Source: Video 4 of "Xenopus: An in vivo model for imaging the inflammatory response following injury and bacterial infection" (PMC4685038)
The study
The authors use transgenic Xenopus laevis tadpoles with fluorescently labelled myeloid cells (granulocytes and macrophages), film these cells in the living, anaesthetised animal, and examine their shape and movement in intact tissue, after sterile wounds and after wounds infected with bacteria.

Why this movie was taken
It is part of the basic description of myeloid cell types in the larva. It shows the ventral fin of an mpeg1:GFP larva; the zebrafish mpeg1 promoter drives GFP mainly in macrophage lineages. This version is the transmitted light channel only (grey), so no fluorescence is seen; a companion movie shows the same recording merged with GFP. There is a single panel. No wound or other treatment is mentioned for this movie. The printed clock runs from 00:00 to 29:00, read as minutes:seconds because the caption gives a 30 min time lapse. The frame interval is not stated for this movie. Scale bar 20 µm.

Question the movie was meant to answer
What shape do macrophage-like cells have within the fin tissue, and how do their shape, projections and position change over time?

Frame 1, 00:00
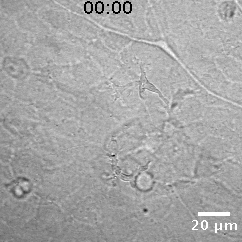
The tadpole's ventral fin is a thin living sheet: two epidermal layers enclose a loose, collagen-rich matrix crossed by nerves and thinly populated by mesenchymal cells and wandering myeloid cells. Macrophages elsewhere patrol such tissue by extending actin-driven projections, gripping or squeezing through the matrix, and taking up debris or microbes. No wound is mentioned, so this recording should probe their baseline behaviour. Here contrast comes only from refraction, but the companion version of the same recording supplies the mpeg1:GFP signal.

Three cells carry the marker at the start. An angular cell in the upper middle has a body under 20 µm long and tapers into several processes, one ending in a fine, twig-like spray and another reaching a crescent-shaped, slightly blurred neighbour that is itself marker-positive. Below, a knobbly, curved strand with a dark granule is also marker-positive, and so is the short projection beside a rounded body about 12 µm across. That rounded body lacks the marker, so the strand and projection form one ramified macrophage-like cell lying against a different cell type. Another rounded cell, at the far left, holds bright globules, perhaps vacuoles or nuclear lobes, and also lacks the marker. The long, smooth fibre with a triangular swelling is probably a nerve branch with a glial cell body. One frame cannot show which cells are motile.

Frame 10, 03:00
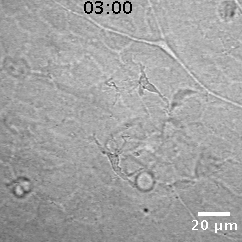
The two ramified cells are remodelling rapidly, which looks like macrophage-type probing of the matrix. The upper body stays in place, but the lower cell shifts its bulk about 7 µm away from the rounded neighbour, judged from the GFP in the companion recording. Its knobbly strand fills out into a spindle-shaped body as small side projections near its lower end withdraw. Between about 01:00 and 02:00 it sends out a process over 10 µm long, away from the rounded neighbour; by 03:00 a thin forked branch is also distinct on the opposite side. Such speed suggests actin-driven extension, with cytoplasm flowing out of the old strand into the body, though processes tilting into focus could exaggerate it. The dark granule at the top of the body does not move, so this is a gathering-in of the cell around that point rather than a translocation of the whole cell.

The rounded cell stays put and smooth beside it.

The upper cell keeps its angular body, but its twig-like spray rearranges into a compact tip with fewer fine branches, which fits a ramified macrophage rather than a quiet mesenchymal cell. The nerve and far-left globular cell hold still, arguing against whole-tissue drift.

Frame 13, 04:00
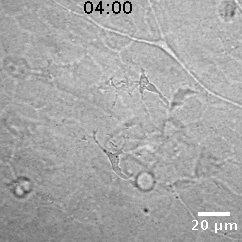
Both ramified cells keep exploring the matrix without moving their bodies, selectively keeping some projections while withdrawing others. In the upper cell, a thin, kinked process becomes traceable by 03:30, spanning most of the roughly 20 µm gap between its body and the twig-like tip. The tip was therefore the far end of a long process all along; because it was already present, the link thickened or came into focus rather than growing anew. By 04:00 fine branches spread from it again, so the compact form I described was transient. Meanwhile the blunt lobe beneath the body narrows, and the opposite process becomes smoother while still reaching the crescent-shaped macrophage-like neighbour.

The lower cell's forked side branch fades from view after 03:30, but the companion GFP signal still fills it at 04:00, so it has left the focal plane rather than been withdrawn. The cell does shorten one projection along the upper side of the rounded neighbour, while a separate foot persists at that cell's edge, and it keeps its long process, now with a split tip. Local actin assembly and disassembly, with adhesion stabilising some branches, would explain this turnover.

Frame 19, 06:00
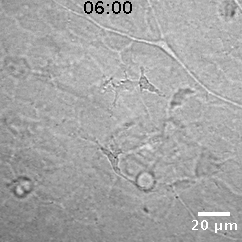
The upper macrophage-like cell breaks contact with its crescent-shaped neighbour and pours its bulk to the opposite side. The neighbour carries the same marker, and GFP in the companion recording bridges the two cells until 05:00 and is gone by 05:30. In the same half-minute the process, knobbly by 05:00, recoils by 5–6 µm, as expected from lost adhesion followed by actomyosin contraction. The lobe beneath the body also withdraws, while the twig-like arbor stays, thickens into a beaded link and carries a short new branch by 06:00. This filling is real rather than focal: the share of the cell's GFP lying in its original body falls from about 70% to just under half. The body outline stays where it was, but the cell's centre of mass moves nearly 5 µm toward the arbor. In other systems colliding macrophages repel one another (fly haemocytes, PMC4398973); whether contact caused the reversal here is a guess.

The lower cell shortens its long upright process, and a finer extension now points sideways, away from the rounded cell. Its foot straightens into a strand that reaches the rounded cell's edge, in contact or merely overlapping in depth. Its body does not move, and the cell is still probing in several directions.

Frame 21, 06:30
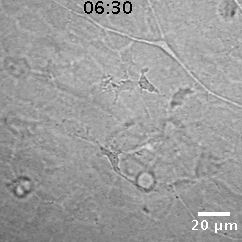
The upper macrophage-like cell is redistributing its cytoplasm rather than moving. The process facing the nerve swells at its tip into a bent knob about 4 µm wide without getting longer. That could be a small actin-rich lobe spreading sideways or a pressure-driven bleb; one 30 s step cannot separate them. On the crescent side, the thick part of the process drains toward a fuller body, leaving a fine thread whose tip has not moved. This resembles a retraction fibre still held by adhesion, so the loss of grip that I suggested for the earlier recoil was not complete. The arbor's link persists while its outer twigs rearrange, and the short new branch becomes frilled.

In the lower cell, the sideways extension is now continuous, reaching nearly 20 µm from the body with a fine upright branch near its end. Beads already lay along this path, so part of the gain may be focus. The strand at the rounded cell's edge persists, consistent with a stable contact.

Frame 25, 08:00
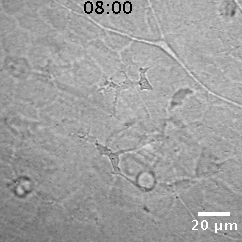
Both macrophage-like cells are shifting their bulk into selected projections ahead of any movement of the body outlines. The upper cell gives up its crescent-side thread: it persists at 07:00, then disappears by 07:30 as that corner rounds into the body, leaving a speck near the old tip. Either the adhesion finally released or a scrap of membrane stayed behind. By 08:00 roughly 60% of this cell's GFP in the companion recording lies in the arbor and its link, outside the original body. The arbor's downward branch gains roughly 5 µm between 07:00 and 07:30, a pace that suggests actin-driven growth, and by 08:00 it reaches a speck that has lain in the matrix since the start. Contact may be chance, so I would not call this targeting. The nerve-side knob becomes a two-pronged tip about 6 µm across, which favours actin-rich spreading over the bleb I considered.

The lower cell fills the base of its sideways extension with a broad, angular lobe, whose front advances about 4 µm. Ahead of it the extension thins and breaks into beads, through draining or loss of focus. The dark granule and the strand at the rounded cell stay put, but the cell's centre of mass has moved about 3 µm toward the lobe since 06:30: the front loads before the rear lets go.

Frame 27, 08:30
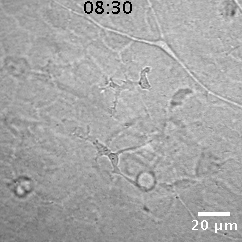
The upper macrophage-like cell folds its nerve-side tip back into one blunt, hooked lobe, so the two prongs were short-lived probes. Its opposite pointed corner also rounds off, as expected if local actin support or adhesion gives way and cortical tension smooths the edge. The upright side branch on the arbor's link shrinks to a short spur, while the downward branch keeps its length and roughens near its end with small side twigs. It may be held there while its tip samples nearby matrix. Brighter edges around this cell suggest a slight change in depth, so some fine detail is uncertain.

The lower cell's angular lobe frays into small projections, including a thin, curved one about 5 µm long on its underside. Beyond the lobe, the beaded extension is traceable again and carries an upright branch roughly 6 µm long, so the earlier thinning was not a permanent break. The front is branching rather than advancing as a single edge, and the granule-bearing body and the strand at the rounded cell remain in place.

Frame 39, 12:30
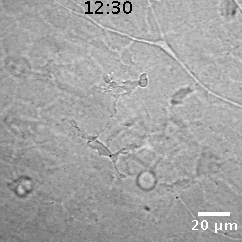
The lower macrophage-like cell now completes a step: it lets go behind and moves its bulk into the arm. Between 09:30 and 10:00 the strand comes off the rounded cell and recoils several micrometres, as the beaded sideways extension fills into a broader, continuous arm and reaches about 7 µm farther the other way. The strand keeps shortening to a small foot, and by 11:00 the dark granule has shifted about 2 µm toward the arm. The wide part of the cell ends up on the arm side of the granule, and the old body thins. Adhesion release at the rear and actomyosin squeezing cytoplasm forward would explain this sequence. The contact I called stable was therefore temporary. The far arm thins again after 11:00, so the cell is not committed to sustained migration, and the opposite process becomes patchy, from draining or loss of focus.

The upper cell withdraws its hooked lobe, mostly by 10:30, leaving a smooth oval 8–9 µm long at its old body site. Its arbor becomes lacier and now holds most of the cell: the oval's share of the companion GFP signal falls to just under 30% by 12:30. The downward branch holds its reach, suggesting an anchored tip.

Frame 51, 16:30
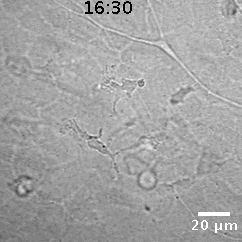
The lower macrophage-like cell moves cargo rapidly while its body outline holds its place. Its dark granule edges about 3 µm toward the fork by 14:00 and stays there, then jumps just over 9 µm into the body between 16:00 and 16:30. Motor transport or a burst of cytoplasmic flow could explain that speed. Because the outline barely shifts, the granule cannot serve as a marker of body movement.

Its opposite process is now a thin continuous strand with a lacy tip, roughly 27 µm long, although better focus may add to this. A short upright branch replaces an earlier fine thread, the far arm splits into a twiggy spray, and the foot near the rounded cell thins and loses its small spread toe but keeps its reach. The cell is exploring at both ends.

The upper cell's oval shrinks steadily to about 5 µm as the adjoining angular region becomes clearer and forms a lower lobe. The oval becomes denser as it shrinks and remains one of the brightest spots of the companion GFP signal, so it is a compact remnant of the old body. It may be losing fluid cytoplasm while a nucleus or large vesicle stays inside; transmitted light cannot tell. The downward branch splays twigs, then loses them without losing reach, consistent with an anchored tip.

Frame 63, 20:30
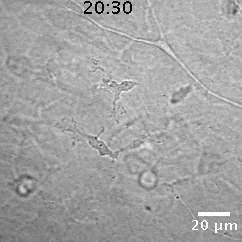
The upper macrophage-like cell finishes leaving its old body site, so it has now translocated and not just probed. Between 16:30 and 17:00 a compact, GFP-bright core passes from the oval into the adjoining region, moving about 6 µm in 30 s; the oval collapses to a small knob at 17:00 and is absorbed by about 18:00. Contraction pushing the contents through a narrow neck would explain the speed; whether the core is a nucleus or a large vesicle is open. The lower lobe then withdraws, leaving a smoother, spindle-shaped body by 19:00 where the link to the arbor had been. On the far side, a branched process becomes clear by 18:30 and then kinks and splays. The downward branch thickens at its root and reaches 4–5 µm farther by 20:00, then shows side twigs, so the tip I called anchored was at most temporarily held.

The lower cell draws its foot near the rounded cell back about 6 µm to a short stub by 18:00. Its body becomes stouter toward that end, perhaps from recovered cytoplasm, while the arm broadens and the opposite process forks. Its granule runs about 6 µm farther toward the arm by 17:00, then drifts back almost as far by 20:00, so its travel reverses while the body stays.

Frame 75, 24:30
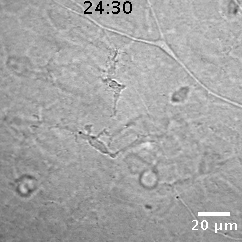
The upper macrophage-like cell redirects its exploration toward the nerve. Its older branched process fades while a new one appears by 22:00, joins the body visibly by 22:30, and becomes a frilly arm about 20 µm long by 24:30. Meanwhile its opposite pointed end shortens slowly, then loses nearly 3 µm in the last half-minute. Contraction there could return cytoplasm to the growing arm; the body becomes compact, with only a modest shift toward the arm. The downward branch forks at 24:00 but loses the fork and about 4 µm of reach, so its earlier gain was temporary.

In the lower cell, the dark granule appears to travel out again: about 6 µm by 22:00, a pause, then roughly 9 µm into the arm's base after 23:00. Reversible travel with pauses favours microtubule motors over one-way flow, although a second dark spot makes its identity uncertain. The body slims, frilly upright projections appear by 24:00, and distant beads suggest a longer arm, or better focus.

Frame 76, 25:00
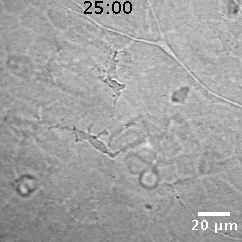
The upper macrophage-like cell keeps withdrawing from its downward side while holding its nerve-side arm. The downward branch loses another 4–5 µm in 30 s and thins at its end. The speck left beyond its tip was in the matrix from the start of the recording, before the branch reached it, so it is debris the branch had touched and not something the cell shed. A dark knob now sits on the branch near its root and the body looks broader, consistent with contraction drawing cytoplasm back. The opposite end stays blunt without shortening further. The nerve-side arm gains no clear length, but its sideways twig sharpens.

In the lower cell, a frilly upright projection collapses to a thin spike as a downward spur about 6 µm long becomes distinct at the arm's base. The dark granule moves another 4–5 µm outward along the arm, the same step as in the previous half-minute, which favours directed transport or flow over random jostling. A second dark knot at the front of the body does not move, so the granule is travelling relative to the cell. The opposite fork fades, by retraction or defocus, and neither body migrates.

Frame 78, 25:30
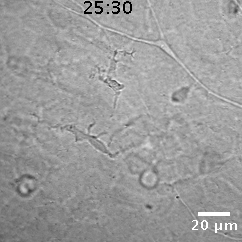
The upper macrophage-like cell puts its growth into the nerve-side arm, whose sideways twig gains about 4 µm in 30 s and ends in a small fork. That speed fits local actin assembly splitting into two probes at the tip, and it now lengthens an arm that had only sharpened before. The downward branch stops shortening: its knob disappears and the branch becomes a smooth taper, as if that cytoplasm had entered the body or spread along the branch.

In the lower cell, the arm's base fills into a thin, web-like sheet reaching the downward spur, which becomes its corner. This suggests a small lamella spreading between existing projections. One upright spike lengthens and hooks while its neighbour loses its blunt tip. The opposite process thins and looks beaded, through draining or a slight focus change. Neither body migrates.

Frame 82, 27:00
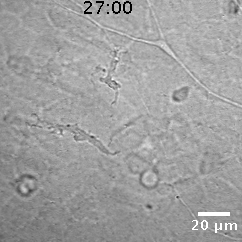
The lower macrophage-like cell is concentrating its material along one axis: it gives up side and rear projections while its forward arm fills out. The upright spikes survive to 26:00, shrink to one thin spike by 26:30 and are gone by 27:00. The arm meanwhile becomes a continuous, lacy process reaching about 30 µm from its base, although beads already lay along that path, so focus may add to the gain. The body slims, and the opposite process loses over 10 µm of traceable length, ending in a short hook. Rear contraction feeding cytoplasm forward would explain this, but the body has not yet followed: the dark knot at its front stays put. The granule, after travelling out along the arm, halts by 26:00 nearly 17 µm ahead of that knot, so cargo has gone ahead of the body. The web-like sheet rounds into a lobe, so that lamella was brief.

The upper cell pulls in its nerve-side twig and loses the fork. Its downward branch shortens slightly to a bent foot.

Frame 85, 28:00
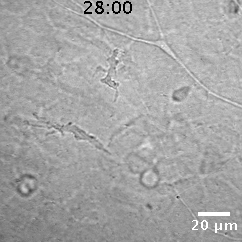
The upper macrophage-like cell is moving material out of its small body and into projections on the nerve side. Its arm kinks and beads at 27:30, then fills out by 28:00 with several short side twigs. The sideways tip twig collapses into a frilled end, so the arm broadens and branches without clearly reaching farther. Near its root, the dark knob disappears as a curved process about 8 µm long becomes continuous with the arm, perhaps by cytoplasm spreading into existing twigs, though focus may help. The downward branch loses its bent foot and about 2 µm.

The lower cell's rear hook straightens by 27:30, then the rear shortens to a narrow point, about 6 µm short of its earlier reach. Its lobe flattens into a ragged edge. The forward arm sharpens into separate threads with little gain in reach. Its two main dark spots barely move, so rear contraction has still not become body migration.

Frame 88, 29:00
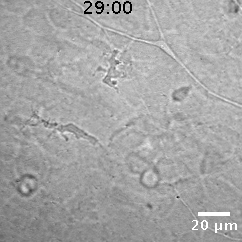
The lower macrophage-like cell now begins to move its body after its rear retraction. Its rear shortens about 6 µm, leaving a blunt end with a faint thread, possibly a retraction fibre, and this time the front follows: the dark knot in the body advances about 4 µm and the granule in the arm nearly 9 µm. The arm's parallel threads become a star-like spray, and a spur regrows beneath the body. Rear contraction driving contents into an arm already laid out would explain the order.

The upper cell pulls its downward branch back about 6 µm by 29:00, leaving a short spur. Its body thins into an angular bend around a compact dark knob about 3 µm wide, perhaps recovered cytoplasm or a vesicle. Its nerve-side arm gains no reach but spreads lacy twigs sideways, and the curved process near its root thickens into a lump, so cytoplasm is probably being redistributed between projections.

Over 29 minutes both cells have relocated as well as probed: from the companion GFP signal, the lower cell's centre moves 31–38 µm and the upper's about 20 µm. Slow steps through intact tissue with constant branching fit local surveillance, though no target or uptake is visible.

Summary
Two ramified, macrophage-like cells explore the fin matrix by continually extending and withdrawing branches, probably using actin assembly, selective adhesion and actomyosin contraction. Each also relocates by shifting its mass along a process it has already laid out. The upper cell starts in contact with a third, crescent-shaped macrophage-like cell; that contact breaks between 05:00 and 05:30 as its mass flows into the arbor on the other side. About 60% has left the original body by 08:00, the remaining oval collapses after 16:30 and is absorbed by about 18:00, and a new body forms where the link to the arbor had been. From about 21:30 it builds an arm toward the nerve. The lower cell gathers away from the rounded cell in the first 3 minutes, releases its strand there between 09:30 and 10:00, lies along its sideways arm by 12:30, pauses, then fills that arm after 25:00 and pulls its rear forward by 29:00.

The lower cell's mass moves 31–38 µm net and the upper's about 20 µm. The rounded and globular neighbours shift only 3–4 µm, in the opposite direction, and the nerve stays put, so drift cannot explain this. No target or uptake is visible.

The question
Shape and change are clear: small, angular or spindle-shaped bodies carry long, branched projections (00:00, 06:30), whose number, length and direction change within 30 s to a few minutes. Position also changes: 06:30, 16:30 and 29:00 show the lower cell advancing and the upper cell's body being replaced, then extending toward the nerve (25:00, 29:00). Average net displacement is roughly 0.7–1.3 µm/min. Zebrafish larval peripheral macrophages average about 156 µm/h in intact tissue, measured as tracked speed (PMC6413720), so these rates are not unusual for wandering tissue macrophages. Transmitted light alone cannot show marker expression, but the companion GFP version confirms it in both cells and in the crescent-shaped neighbour, and not in the rounded or globular cells. It also shows that some branches that seem to vanish have only left the focal plane. Nuclei are not identifiable in either version.

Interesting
1. The cells move in steps, filling an existing branch and then emptying the old body. Branches may select the path before the cell commits. In cultured macrophages and models, competing arms decide direction, and many arms favour local exploration over long-range travel (PMC12757058). Displacement is well supported; the mechanism is less so. Nuclear and F-actin labels, with myosin inhibition, would test it.

2. The upper cell's mass leaves the side where it had touched the crescent-shaped cell, and the touching process recoils within 30 s. This resembles the contact repulsion known between fly haemocytes (PMC4398973), but mass had started to shift before the break and one event proves nothing. Its late arm then reaches fine fibres leading to the nerve (25:00, 29:00), by guidance or chance. Confidence is low for both. Three-dimensional imaging of many contacts, with a neuronal label, would help.

3. A dark granule in the lower cell jumps just over 9 µm in 30 s (16:00–16:30), overshoots, drifts back by 20:00, then travels out along the arm to 26:00, while a second dark knot in the body stays still until 28:00. Microtubule motors carrying a phagosome or lysosome could do this, as could cytoplasmic flow. Confidence is good for the movement and low for the cause. Lysosomal dye, faster imaging and mild microtubule disruption would discriminate.

